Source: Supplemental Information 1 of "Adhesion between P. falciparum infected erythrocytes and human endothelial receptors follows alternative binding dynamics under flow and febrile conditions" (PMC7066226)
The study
The authors pass infected human erythrocytes over cells displaying single human endothelial receptors in a laminar flow chamber, vary wall shear stress and temperature, and track the erythrocytes by software.

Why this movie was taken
Judging by file order, it shows erythrocytes with knobless trophozoite-stage parasites over a layer of CHO-745 cells expressing CD36, at 3 dyn/cm². The file has no caption, so this is inferred; the isolate (3D7 or IT4) and temperature are not given. It is a single transmitted-light view. Small coloured, numbered circles are overlaid by the tracking software (trackdem) on detected moving particles; the paper gives no meaning for individual colours. Images were taken every 5 s, for 10 min at this shear stress; no clock or scale bar is visible. Numbers are higher in the first frame than the last, so playback may not be one continuous forward run. Black side bars are padding.

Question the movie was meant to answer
Do knobless infected erythrocytes interact with CD36-expressing cells at this shear stress, and if so, how do they behave?

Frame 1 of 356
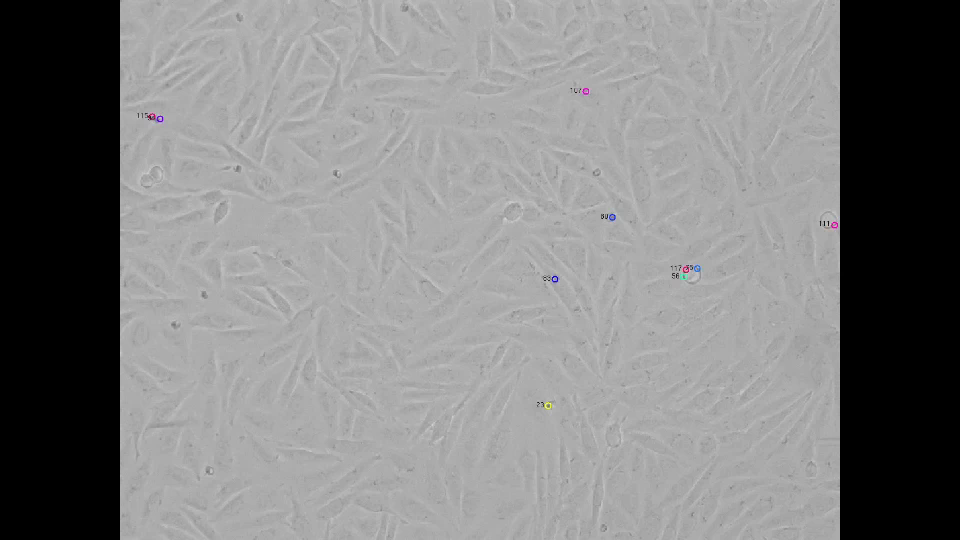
The system is a model of how malaria parasites lodge in blood vessels. Inside an erythrocyte, a *P. falciparum* trophozoite exports the adhesin PfEMP1 to the host membrane, where it can grip endothelial CD36 and keep the cell out of the circulation and away from the spleen. In other work, knobs, built on the parasite protein KAHRP, concentrate, raise and anchor PfEMP1 (PMC6269544). Here they are missing, so the experiment tests whether adhesin without that platform can form bonds that hold or slow a cell at a low, steady wall shear stress. CHO-745 cells lack normal glycosaminoglycans, so they leave displayed CD36 as the main intended receptor.

The CHO cells form a nearly confluent, spindle-shaped layer, with a few rounded cells that are probably dividing or loosely attached. Scattered over them are roughly ten small, compact, dark-centred bodies, much smaller than the rounded CHO cells and probably infected erythrocytes, the dark centre perhaps parasite pigment. They are sparse and separate, so most of the CD36 surface is unoccupied. Several tracker marks lie against rounded CHO cells or on faint specks of the layer and may be false detections, while all but one or two of the dark bodies are unmarked, so the marks cannot serve as a cell count. A single frame cannot separate firmly bound, rolling and passing cells.

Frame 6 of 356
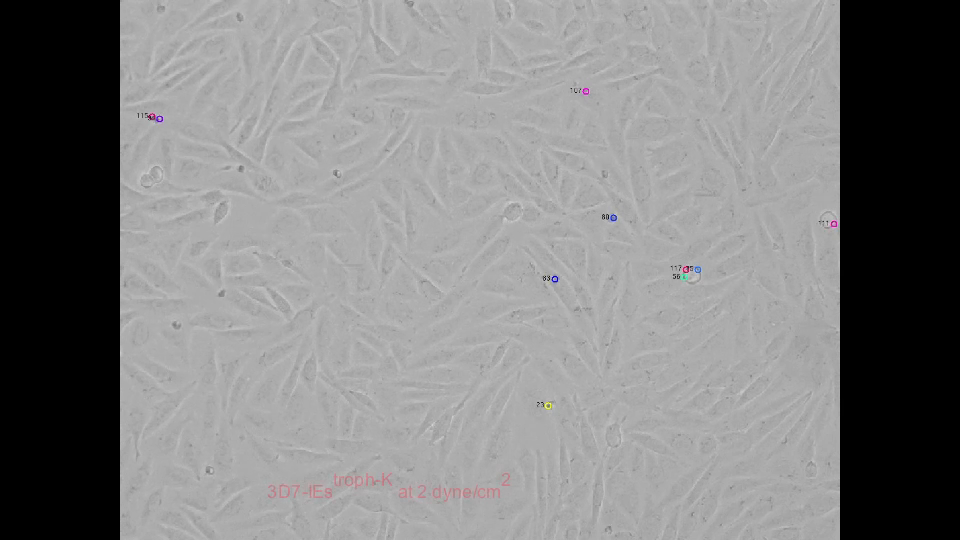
The infected erythrocytes are creeping along the CD36-bearing layer, probably by forming and breaking short-lived PfEMP1–CD36 bonds as the fluid pushes them. Several compact dark cells shift the same way over fixed CHO cells: the fastest advances about two of its own diameters, two others about one, and others half or less. A few barely move, so bond number or lifetime probably differs between cells. The movement comes as a single step, suggesting each image is held for three video frames, so it may represent about 5 s. An unbound cell near the surface should cross the field much faster, so even without knobs the adhesin seems to brake the cells without locking them. Whether they roll or slide is not resolved.

The on-screen label gives the isolate as 3D7 and the shear stress as 2 dyn/cm², not the 3 inferred for this file. The creeping cells are nearly all unmarked, so the tracker misses motion at this point.

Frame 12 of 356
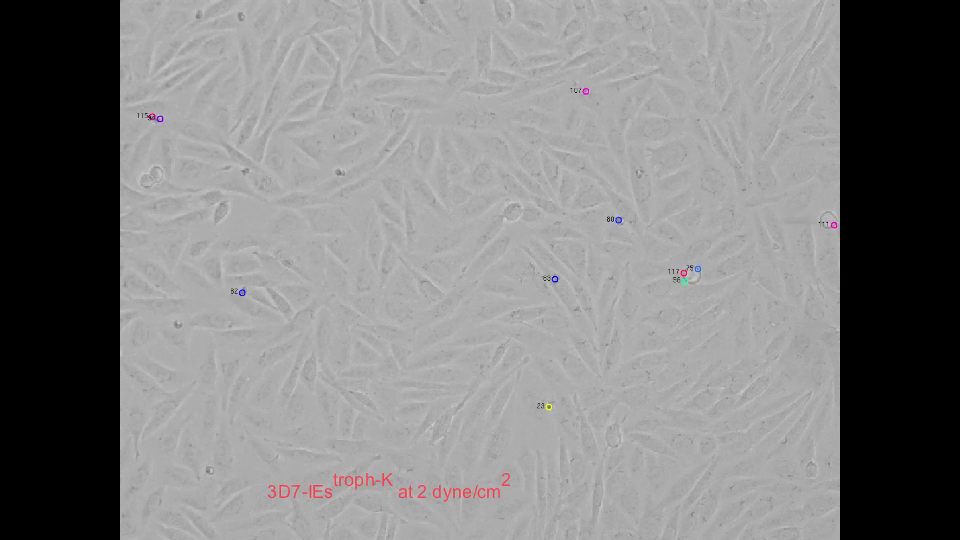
The knobless infected erythrocytes keep moving along the CD36 layer at very different speeds, and the spread now looks like persistent differences between cells. Over two image updates (about 10 s if each is one 5 s exposure), two cells travel roughly four of their own diameters and another about two and a half. A few shift half a diameter or less, and two stay essentially fixed while the CHO cells beneath do not move.

Sustained creep fits continual bond turnover, with new PfEMP1–CD36 bonds forming downstream as trailing ones break. The held cells probably have more or longer-lived bonds, from more surface PfEMP1 or locally denser CD36, though snagging or nonspecific sticking would look similar. One creeping cell is now tracked, so some marks do report infected cells. A cell near the lower edge is no longer visible, and whether it detached or was carried out of view cannot be told. Rolling versus sliding remains unresolved.

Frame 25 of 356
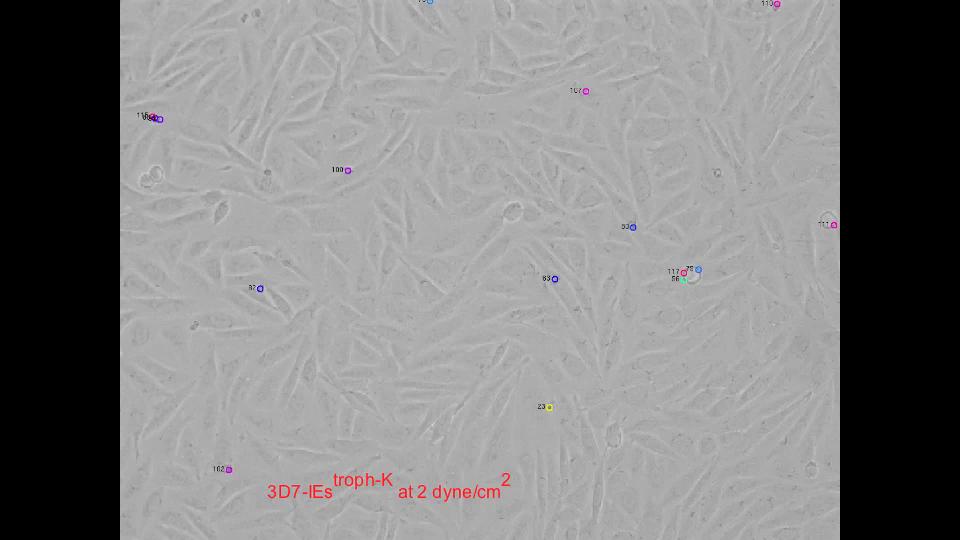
The infected erythrocytes continue to travel downstream, but individual cells now also change speed, so my earlier picture of persistent differences between cells needs softening. One tracked cell beside a spindle-shaped CHO cell advances about two diameters early on, then holds its place for the rest of the interval. Another tracked cell moves in short advances separated by pauses.

Such stop-and-go motion would follow if the few PfEMP1–CD36 bonds at the contact zone sometimes outlast the pull of the flow, then break before enough replacements form. The first cell may instead have met the raised edge of its CHO neighbour, which would stall it mechanically.

Speeds still vary widely: the fastest cell covers roughly nine diameters, two others about two and a third about one, while one stays fixed. Without knobs, the adhesin seems to slow most of these cells without securely anchoring them. Whether they roll or slide remains unresolved.

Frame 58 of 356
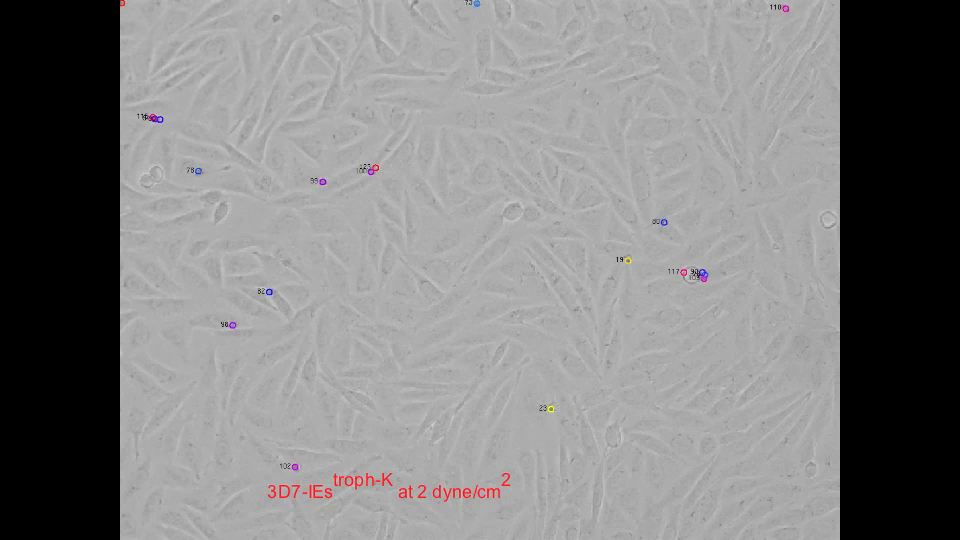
The infected erythrocytes alternate between braking and moving on, which supports reversible bond turnover over fixed fast and slow classes. One cell crosses about five diameters in the first steps, then slows to a creep along a spindle-shaped CHO cell. Another does the reverse, nearly holding before covering about seven diameters, and a third pauses, jumps more than two diameters and pauses again. Such switches may reflect PfEMP1–CD36 bonds being gained and lost, although CHO contours or uneven CD36 could set the pace. Cell shape is another possibility: on human endothelial cells, trophozoite-stage erythrocytes flip over as they go, which alone makes their speed oscillate (PMC6269544).

The cell that had stalled beside its CHO neighbour edges forward about one diameter, so that hold was not permanent. Another stays nearly fixed. Mid-layer, a disc with an off-centre dark spot appears between one image and the next with nothing upstream of it, holds for three images, then advances about two diameters. That looks like capture from the flow, if playback runs forward. A second cell appears beside the rounded CHO pair.

If images are 5 s apart, even the seven-diameter run averages only about 1–2 µm/s, whereas unbound near-wall cells should reach hundreds. Knobless cells therefore still engage the surface, though rolling and sliding remain indistinguishable.

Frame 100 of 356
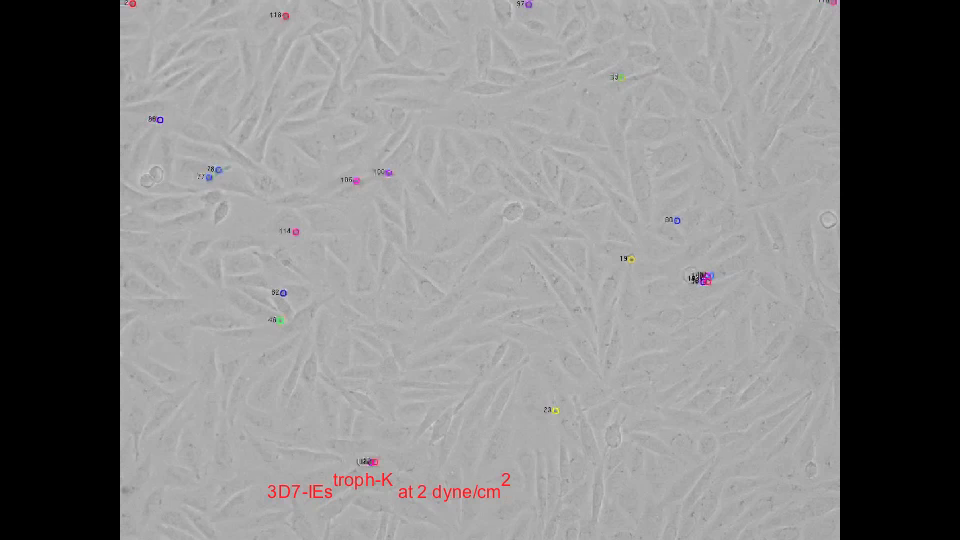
The infected erythrocytes keep creeping downstream, and neighbouring cells stop and restart partly independently, as expected if each has its own small set of PfEMP1–CD36 bonds. The cell near the lower edge covers nine to ten diameters, in uneven steps of a fraction to nearly two diameters per image. Another covers about five diameters, then slows beside a spindle-shaped CHO cell before moving on, and its upper neighbour also pauses. During these pauses the lower-edge cell and one farther downstream keep advancing, so a halt in flow cannot explain them; bond lifetime, patchy CD36 or CHO contours could.

A newly visible cell between these groups advances about two diameters and then nearly stops. A faint body slightly upstream one image earlier is probably the same cell arriving, perhaps captured from the flow. The two slowest tracked cells also edge forward by roughly half a diameter, so what I called nearly fixed looks more like very slow creep than firm arrest.

Some cells change track number while continuing smoothly, so a new number need not mean a new arrival. Rolling and sliding remain unresolved.

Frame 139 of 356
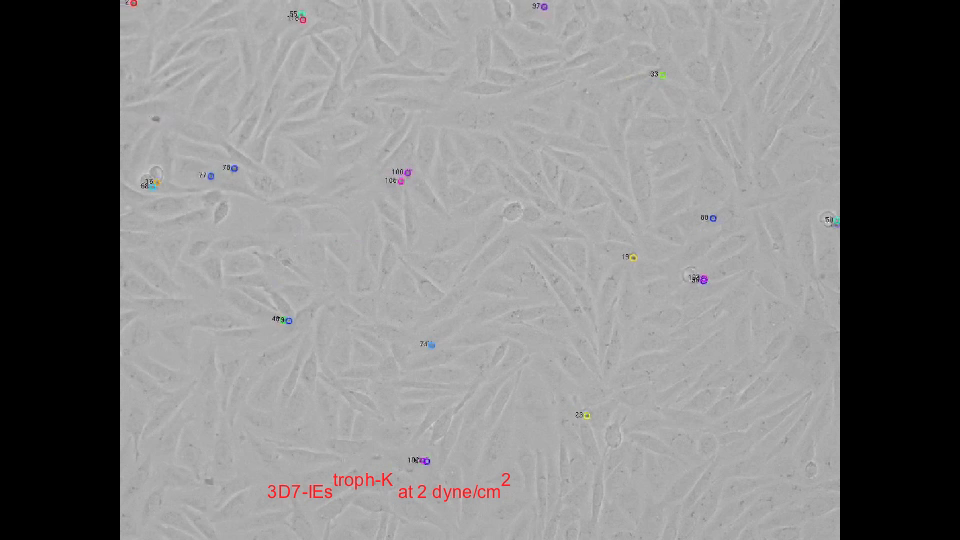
The infected erythrocytes still move in bursts, and this interval shows that local binding sets the pace more than shared conditions do. Two neighbours near the rounded CHO pair part company: one creeps steadily for about two diameters while the other scarcely moves. Two more converge, the upstream cell advancing about six diameters and drawing level with its slower partner. Cells this close feel similar flow, so their PfEMP1–CD36 bonds, or the small patch of CHO surface beneath each, probably differ.

Release also looks abrupt. One cell holds, runs about four diameters, then holds again; another barely moves, accelerates, and is no longer visible at the end, perhaps having detached or escaped tracking. The lower-edge cell also speeds up late. Some of these runs overlap, so a flow fluctuation could contribute, but other cells slow or stay held meanwhile. A cell newly tracked mid-layer creeps about one diameter, while two elsewhere remain almost fixed.

Rolling versus sliding is still unresolved.

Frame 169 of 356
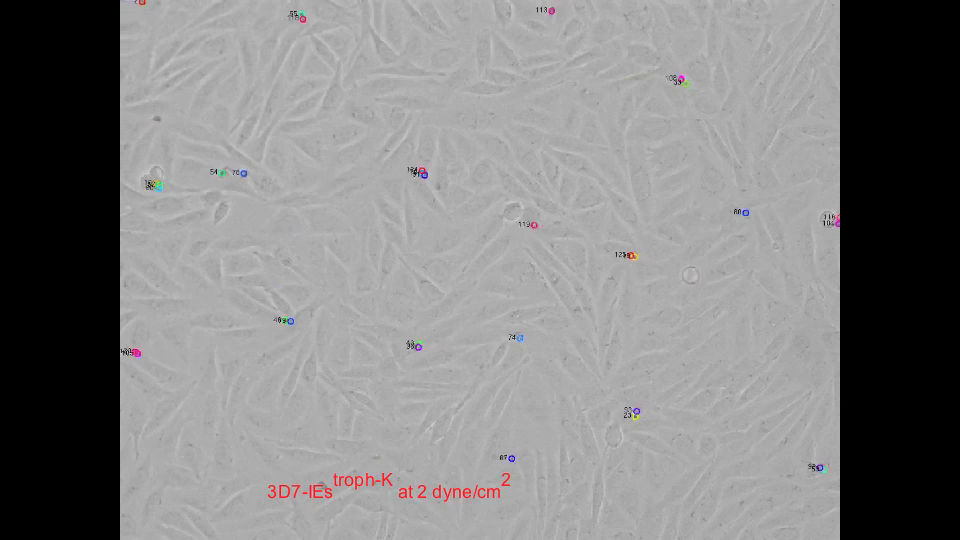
The infected erythrocytes again advance in bursts, and the two fastest cells stop out of step with each other. The lower-edge cell and another mid-layer each cover about eleven diameters. The mid-layer cell brakes first, while the lower-edge cell jumps more than two diameters; it then moves on while the lower-edge cell stands still for two images. Both finally restart together with steps of about two diameters. A dip in flow would have stopped both at once, so separate loss and gain of PfEMP1–CD36 bonds, a pause in flipping or CHO contours explain the halts better, and the shared restart of two cells could be coincidence.

Other differences persist. Two cells stay almost fixed throughout, the neighbours near the rounded CHO pair each creep roughly one diameter, and another cell covers most of its six diameters in two separate runs.

The two cells that had converged come into apparent contact, then one seems to move about two diameters ahead, so any attraction between them is weak beside the drag and their surface bonds. A cell creeps in across the upstream edge of the view, already slow and so probably already bound. Mid-layer, another appears between two images with nothing upstream of it, a possible capture. Rolling versus sliding remains unresolved.

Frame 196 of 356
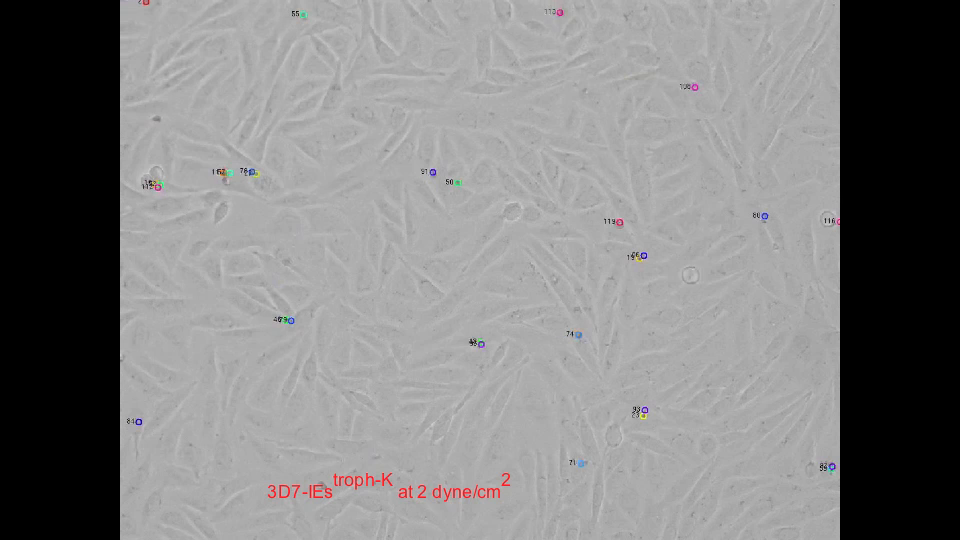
The infected erythrocytes keep braking and slipping on the CD36 layer, and one pause here is genuinely shared. The cell that starts beside a rounded CHO cell covers about eleven diameters, slowing to a crawl midway and then surging; a second mid-layer cell travels about eight, stalling over part of the same period. In one image step during that lull, near 5 min, almost every tracked moving cell stands still, which is more than independent stops should produce. A brief dip in flow, or two images taken closer together than usual, would explain it.

The restart is not shared in the same way. In the final step three mid-layer cells move fast, but most others do not, and the pair that had touched shift by less than a diameter. The slowest cell stays fixed throughout. Differences in PfEMP1–CD36 bond number or lifetime, or in the CHO surface, probably determine how far each slips.

One upstream cell is no longer visible midway, perhaps detached. Another creeps in across the upstream edge of the view and advances about two diameters, so it was probably already bound rather than newly captured. Rolling versus sliding remains unresolved.

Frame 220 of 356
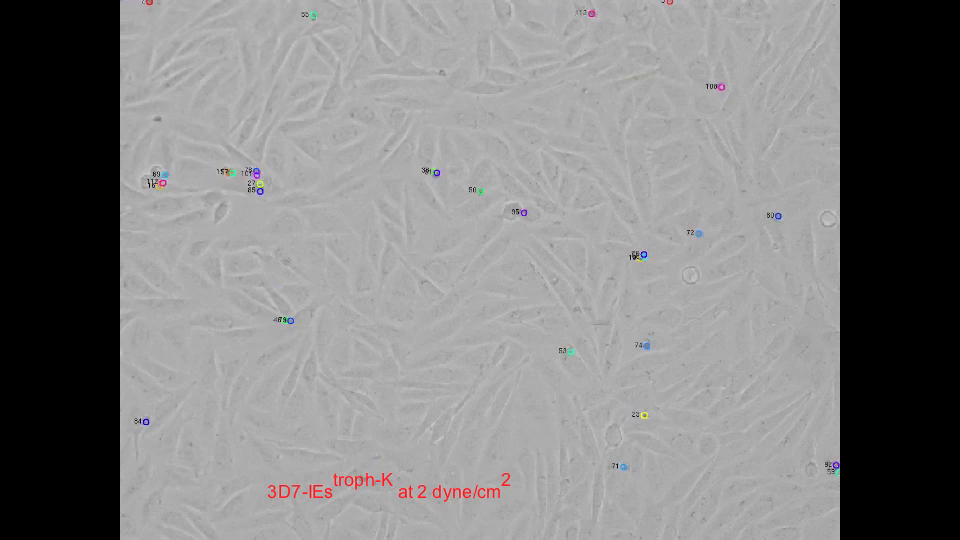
The infected erythrocytes keep creeping and slipping on the CD36 layer, and local braking shows clearly. Three mid-layer cells each advance roughly eight to eleven diameters. Midway, two of them slow sharply and a cell nearer the lower edge almost stops, yet the third keeps its pace of about one diameter per image. Reduced flow or uneven image timing should have slowed all four, so this lull probably reflects longer-lived PfEMP1–CD36 bonds or resistance from the CHO contours.

All four move faster toward the end, but each peaks in its own image rather than in one common surge, so no shared push is needed. A cell toward the upper downstream edge gains about four diameters at a nearly even pace, and two others stay essentially fixed, so the response depends on each cell's contact with the layer.

The touching pair moves off together, then only one mark remains, leaving separation, overlap and duplicate detection possible. A late mark beside a rounded CHO cell has no dark body at its site one image earlier, so it is either a sudden arrival or a false detection. Rolling versus sliding remains unresolved.

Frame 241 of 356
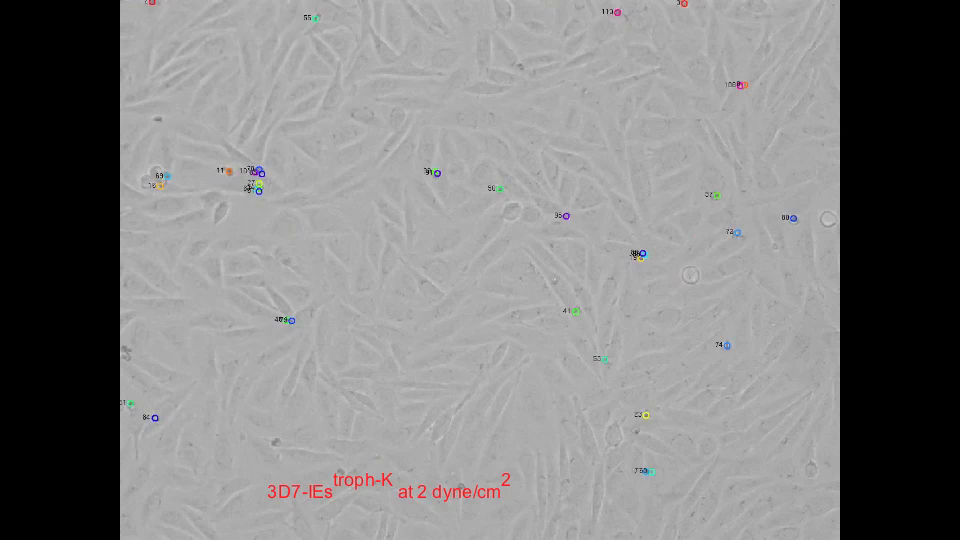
The infected erythrocytes keep alternating between hold and slip on the CD36 layer, and neighbouring cells again respond in opposite ways to the same flow. One mid-layer cell holds for the first half of the interval, then slips about six diameters with increasing speed. Another creeps at first, then covers about ten in all. A third, nearer the lower edge, instead starts fast and brakes to near rest.

Late on, the first two move quickly together, but most tracked cells do not join them: the braked cell scarcely responds, a newly tracked fast cell slows, and the firmly held cell toward the lower edge barely shifts. PfEMP1–CD36 bond turnover probably sets each cell's resistance, although local CHO contours could do the same.

The mark beside the rounded CHO cell, which I suspected was false, travels about six diameters away, so it was probably an infected erythrocyte. It had appeared there between two images, as a freshly captured cell would. The late mid-layer mark sits on a speck of the layer that has not changed, so it is probably false. The one near the upstream edge follows a cell that has just crossed into view, which need not be a fresh capture.

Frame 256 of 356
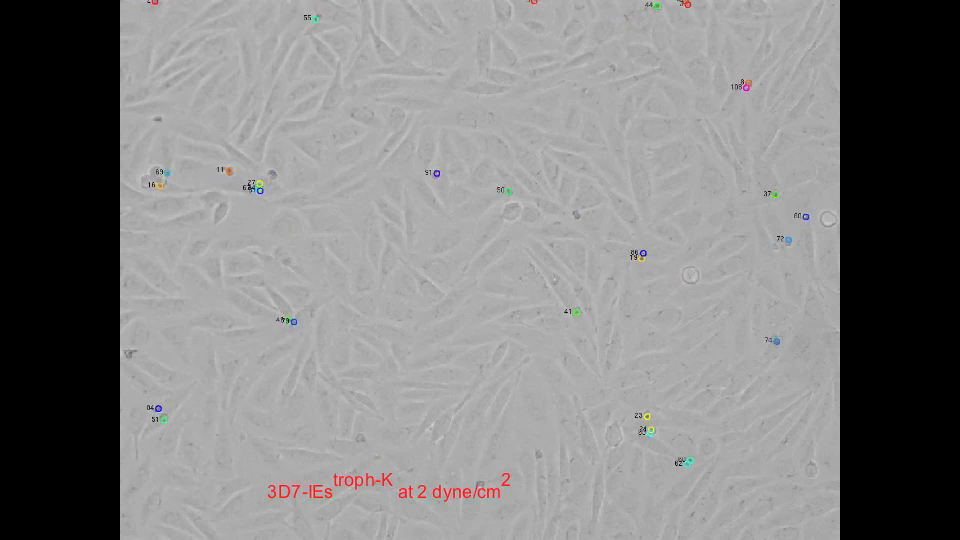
The infected erythrocytes again slip and brake out of step along the CD36 layer. Three on the downstream side cover about six to seven diameters each and move fast in the last step, though two of them nearly stall at different moments. A cell near the upstream edge does the opposite, running about four diameters and then holding beside a slower neighbour while the others accelerate. Fewer than a third of the moving cells join the late acceleration, so a rise in flow is possible but not needed. The braked cell probably gained enough PfEMP1–CD36 bonds to resist, or was stopped by its neighbour or the CHO contours. Several cells elsewhere stay nearly fixed.

Two cells lose their marks yet remain visible as dark bodies that stay on the layer, and a newly marked cell near the lower edge seems to have been creeping there unmarked. Gain or loss of a mark alone therefore reports neither capture nor detachment; bound cells can outlast their tracks. Rolling versus sliding remains unresolved.

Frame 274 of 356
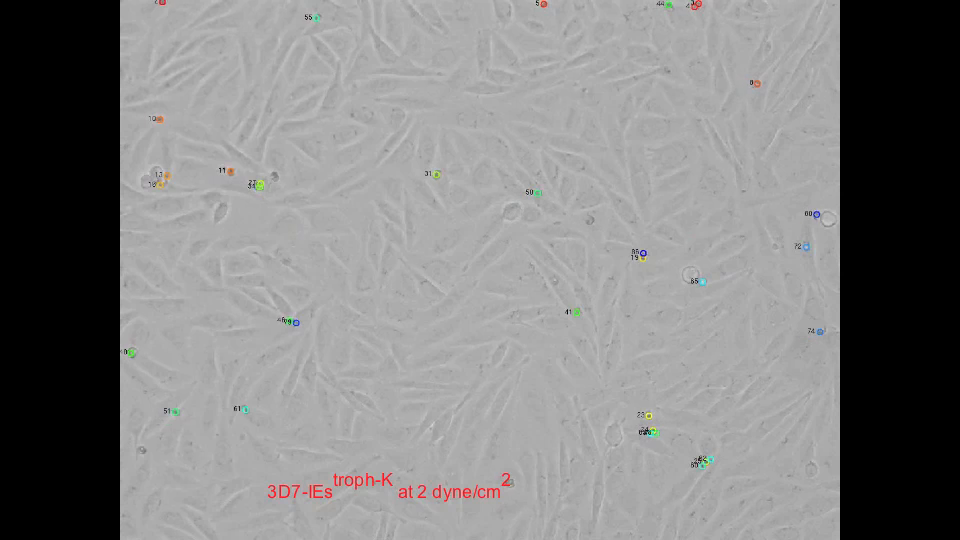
The infected erythrocytes keep exchanging hold for slip out of step. One on the downstream side covers about two diameters in a single early step, then slows. Its upstream neighbour and a cell near a rounded CHO cell do the reverse, nearly holding before slipping about two and four diameters. The touching pair near the lower edge creeps steadily, stops for one image and goes on. How far each cell goes probably depends on its PfEMP1–CD36 bonds or the CHO contours beneath.

About half the marks move less than half a diameter. Some of these lie on unchanging specks, on the rim of a rounded CHO cell or twice on one body, so they overstate firm holding. Genuine holds remain, however: one dark cell toward the lower side does not move measurably for the whole half minute, so loss of knobs does not exclude holding at 2 dyn/cm².

Near the upstream edge, a dark body appears between two images close to two converging cells while both are still in place, so neither was released to become it. It runs about seven diameters with decreasing steps before it slows, as a cell gaining bonds after capture would. Rolling versus sliding remains unresolved.

